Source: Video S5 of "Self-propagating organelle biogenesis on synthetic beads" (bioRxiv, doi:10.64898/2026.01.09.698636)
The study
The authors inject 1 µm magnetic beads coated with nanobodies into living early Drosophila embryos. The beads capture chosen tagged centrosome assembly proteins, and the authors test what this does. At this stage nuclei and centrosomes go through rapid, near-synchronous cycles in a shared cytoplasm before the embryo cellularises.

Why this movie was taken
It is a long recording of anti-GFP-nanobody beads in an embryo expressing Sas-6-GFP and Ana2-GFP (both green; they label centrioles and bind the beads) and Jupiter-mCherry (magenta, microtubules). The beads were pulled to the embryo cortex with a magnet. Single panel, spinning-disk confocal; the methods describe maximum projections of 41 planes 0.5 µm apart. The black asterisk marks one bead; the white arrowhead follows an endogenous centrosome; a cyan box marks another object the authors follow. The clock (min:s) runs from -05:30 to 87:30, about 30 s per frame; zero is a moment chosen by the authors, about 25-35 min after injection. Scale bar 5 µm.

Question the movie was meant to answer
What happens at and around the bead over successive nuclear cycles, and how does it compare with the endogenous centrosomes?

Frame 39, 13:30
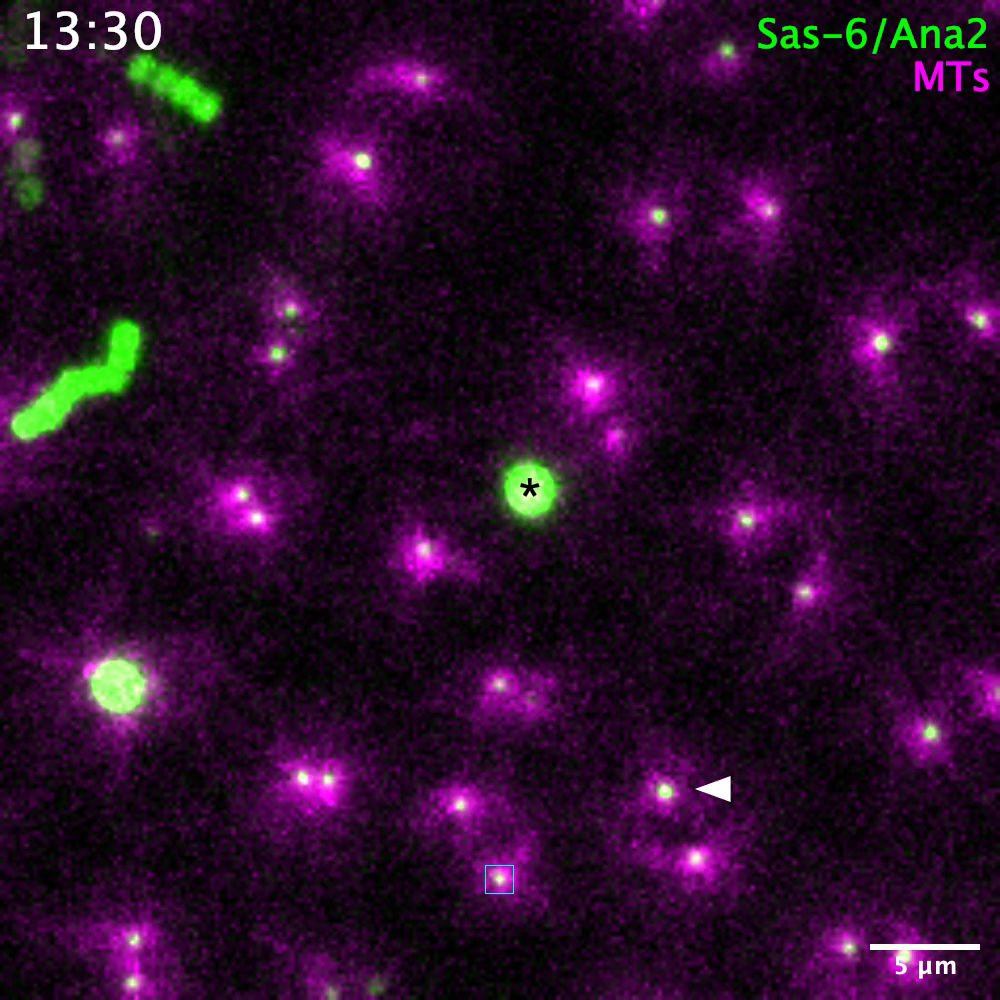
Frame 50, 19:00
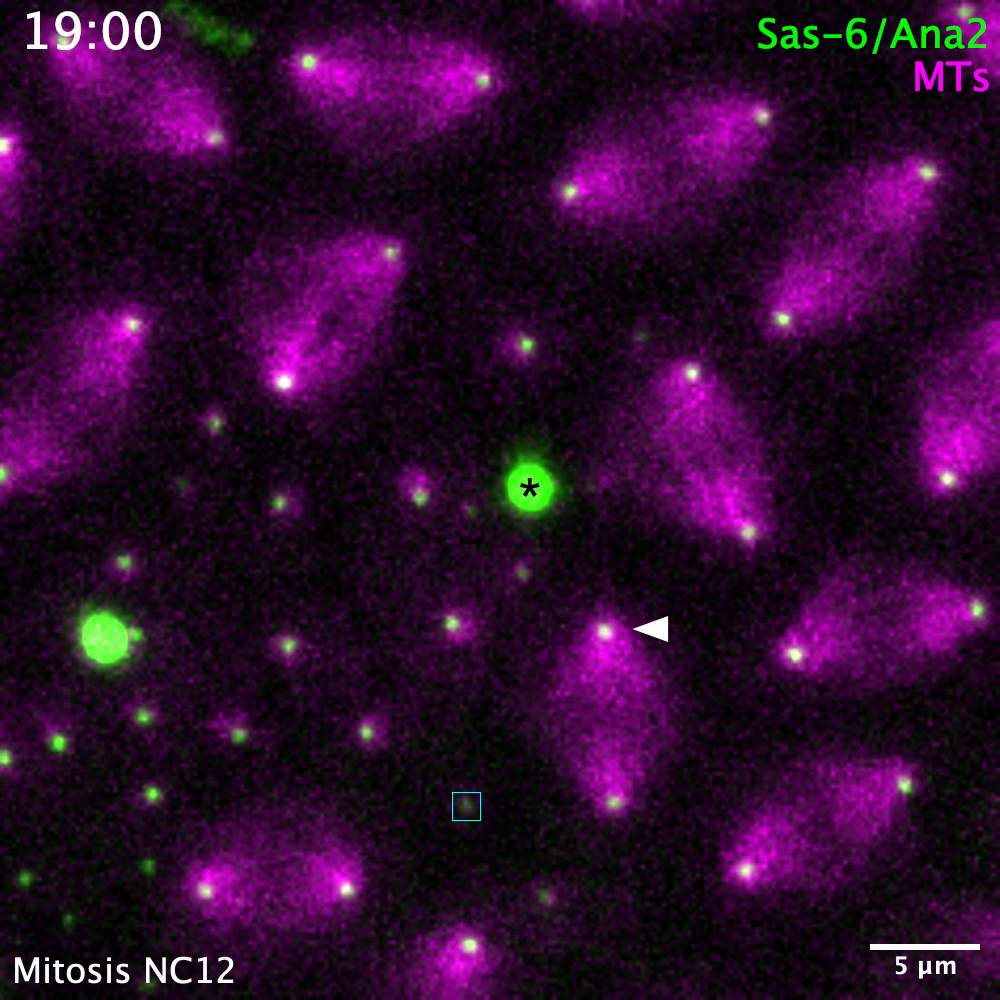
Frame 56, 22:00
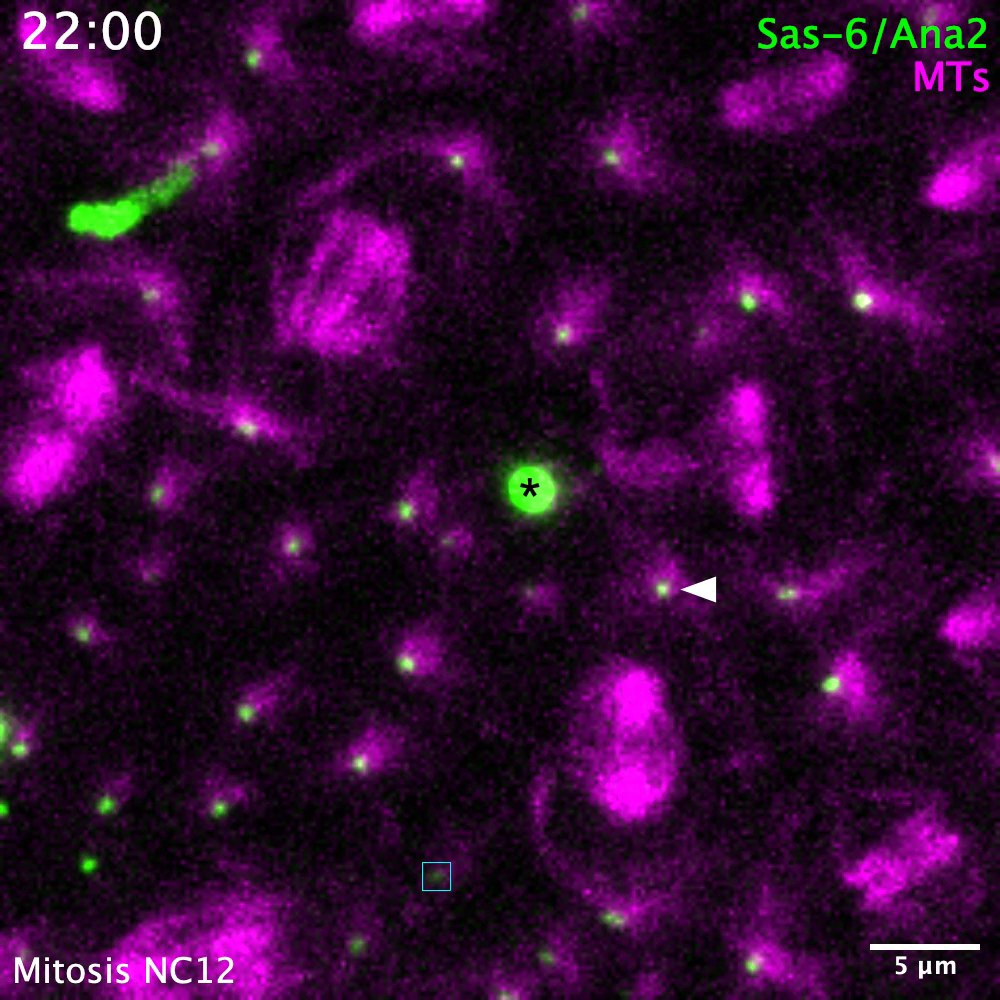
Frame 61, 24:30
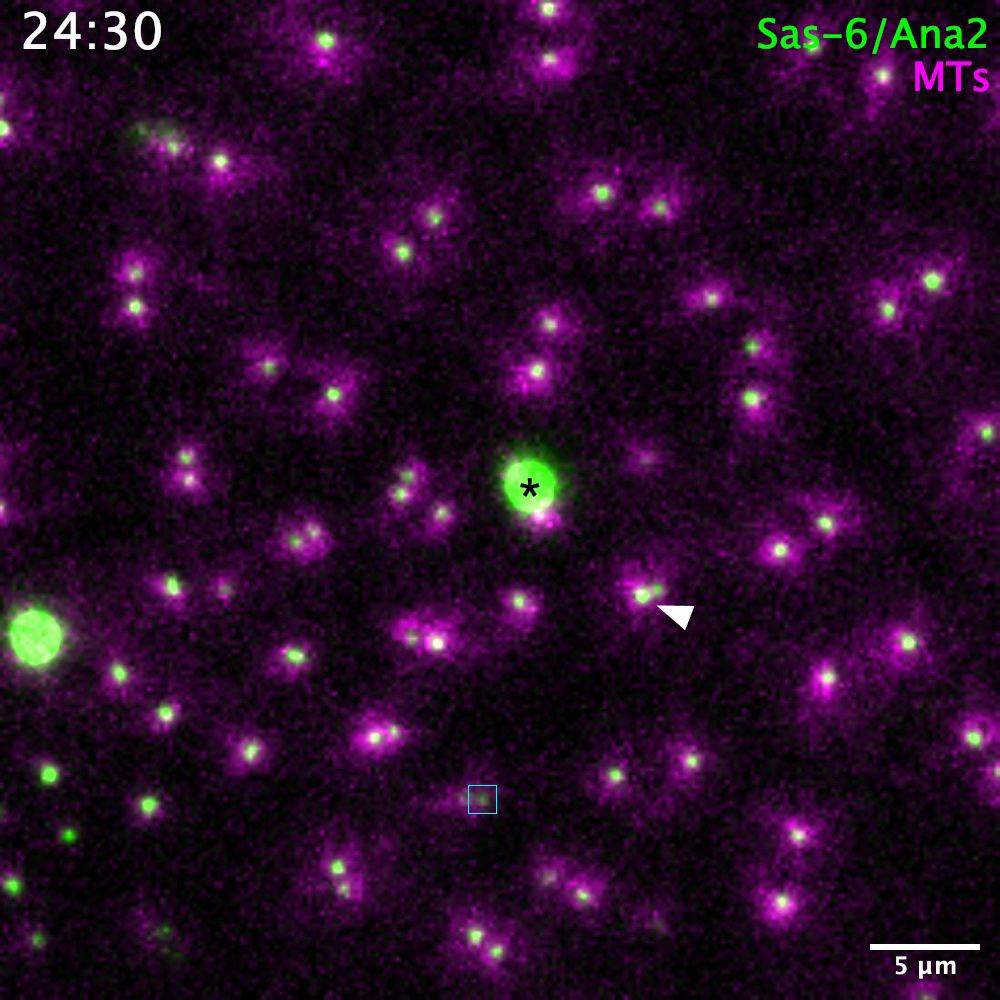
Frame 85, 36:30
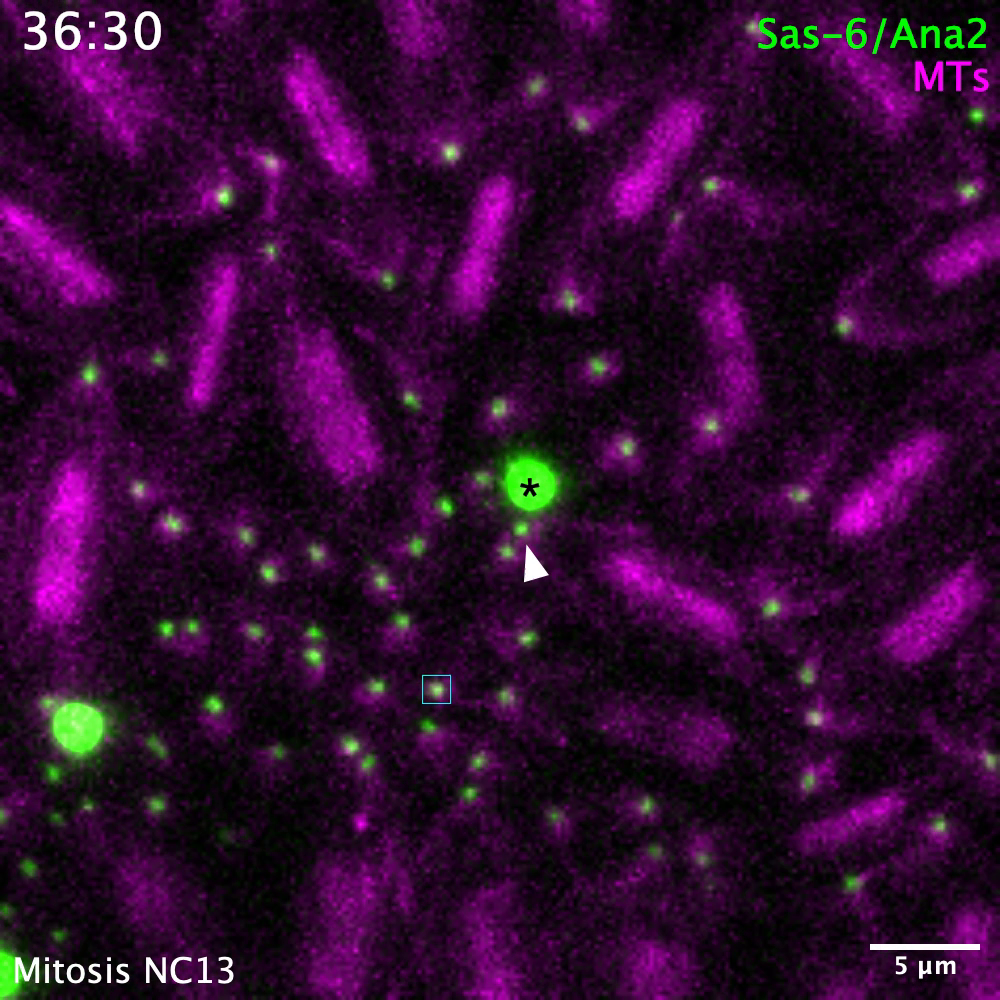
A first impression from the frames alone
Bead-derived bodies keep splitting at mitotic exits with a short lag and reduced separation, without nuclei. Bodies form pairs at 13:00-13:30, 24:30, and 39:30-42:00, soon after endogenous pairs, and the boxed lineage is recorded as splitting at four exits. Pairs away from nuclei often stay around 1 µm apart when endogenous pairs are already farther apart. This implies cytoplasmic control of duplication and disengagement, while full separation probably needs strong asters or a nuclear surface. In other work, Drosophila centrosomes can cycle without nuclei; what is new here is such behaviour in bodies released from a synthetic surface.

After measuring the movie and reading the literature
Nucleus-free bead-born centrosome particles stay closer together
Centrosome-like particles born from beads split without nuclei, as the authors report; in this one embryo, at the last mitotic exit, 11 such pairs became visible a median 1.5 minutes after 14 nuclear centrosome pairs and lay about half as far apart at the same time after splitting, then partly caught up, for a reason that is not tested.

Limits first. The lag is established at one exit of one embryo, and no cause was tested. Equal-spacing comparison, detached endogenous centrosomes, a disengagement marker and depth information are all missing, and Fig. 7A was not opened.

The bodies released from Sas-6/Ana2 beads do split after mitosis while lying in a patch without nuclei. I followed pairs backward until they merged into one dot: 11 at the NC13 exit, 5 at NC12, 3 at NC11. This is the authors' own finding: four rounds "in synchrony", Fig. 3C and Video S5. Nucleus-independent centrosome duplication in fly embryos is older, from gnu mutants.

The part not found in the passages read is how sisters behave after splitting. At the NC13 exit, 9 of 11 body pairs but only 1 of 14 endogenous pairs first resolved at frame 91 or later (medians 40:00 and 38:30). At 42:30 all 11 body pairs were 1.5 um apart or less, and 13 of 14 endogenous pairs were 1.8 um or more; three frames after each pair's own split the medians were 0.73 and 1.38 um. Bodies then moved further, to 2.19 um at 48:30 against 3.46 um. In Video S4 sisters are closer too, at frames 31-33, but not significantly at the frames before and after, where few pairs were usable.

The claim of a lag at each exit does not hold. At NC12 bodies and endogenous pairs resolved at the same frames, and their distances overlapped. NC11 could not be tested, NC10 is one body against one centrosome, and the S4 delay is at most a minute and unproven. The Fig. 7A legend says both separate at the same time.

Why body sisters stay closer is open. Bodies lack nuclei and are also crowded. Pooled spacing correlates strongly with distance, but within bodies or within endogenous pairs it does not, so the correlation may only restate the two classes. Endogenous sisters normally move round the nuclear envelope, and detached ones often migrate incompletely, which makes loss of that surface reasonable. Weak asters are not excluded: endogenous asters are brighter and pooled brightness correlates with distance, though within bodies the trend is reversed. A nucleus is not strictly needed for wider separation, since bodies partly catch up. For the lag, immaturity, a local phase delay and slow opening below resolution remain.

Seen: splitting, its timing and projected distance. Inferred: disengagement, cytoplasmic control and the mechanical cause. This is a modest, unplotted addition to a phenomenon the paper already reports.

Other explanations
Separation (main cause, summing to 1):
(a) No nuclear surface or spindle pull alone: 0.3. For: endogenous sisters normally move round the nuclear envelope. Against: gnu embryos and enucleated worm embryos separate centrosomes without nuclei.
(b) Crowding alone: 0.2. Patch spacing 3.0 vs 5.6 um. Against: no dependence within either group.
(c) Both: 0.2.
(d) Weaker asters or immature particles: 0.2. For: pooled aster brightness (rho 0.40) and green brightness (rho 0.39, p=0.018) correlate with distance; Fig. S3 and the text on S14 report dimmer CLiPs. Against: green medians are close (dimmer spot 96 vs 88, not tested); within-body trend absent or reversed.
(e) Projection: pairs tilted in depth look closer: 0.1; not testable here.

Lag (if real):
(f) Particle immaturity, about 0.3.
(g) Local phase delay, since the paper says the oscillator is organised around nuclei, about 0.3. It would not explain lower distance at matched age.
(h) Slow opening below resolution makes splitting look late, about 0.3; the later elongation fits this as well as a true delay.
The lag persists after adjusting for spacing (+2.6 +/- 1.0 frames).

(i) Chance neighbours: rejected for backtracked pairs. Not rejected for the nearest-neighbour pairs in S4.

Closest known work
Nearest: PMC10911390 (opened at passages), gnu-mutant fly embryos and explants: centrosomes keep duplicating and asters separate by short-range pushing without dividing nuclei. Same: nucleus-independent duplication and separation in fly cytoplasm. Left as new: bead-born bodies measured beside nuclear centrosomes in one cytoplasm, with smaller early distance.
PMC8767211 (opened at passages): sisters migrate round the nuclear envelope; centrosomes detached in a Cnn mutant often do not fully migrate, yet form daughters. Closest precedent for poor separation off the nucleus, though with altered PCM.
PMC10627822 (opened at passages): enucleated C. elegans; sister spacing by dynein without nuclei; cites gnu separation as almost entirely nucleus-independent.
PMC9210305 (opened at passages): NC13 separation takes 306 s and reaches 4.4 um in controls; slower in some cen-mutant centrosomes.
PMC7327525 and PMC1885955: abstracts only; autonomous Plk4 oscillation, and de novo centrioles in flies.

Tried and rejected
Forward tracking from metaphase kept 28 of 82 parents at NC13 and 12 of 55 at NC12 and was replaced by backtracking. NC10-NC12 automatic counts are too few, or biased to slow pairs, to test the lag well; what they show at NC12 is no lag. S4 backtracking gave too few pairs. An S4 frame-36 comparison gave 0.49 um endogenous (n=8) vs 1.45 um bodies (n=15), opposite to the finding; it was set aside because most endogenous values were false double peaks on single dots and true sisters exceeded the 2.9 um limit. Body distances after frame 109 (n=4) rejected. Dim, unresolved or bead-adjacent patch dots were not scored. Fully automatic classification was replaced by eye; border pairs were tested both ways. No blinding, no embryo-level replication of the lag.

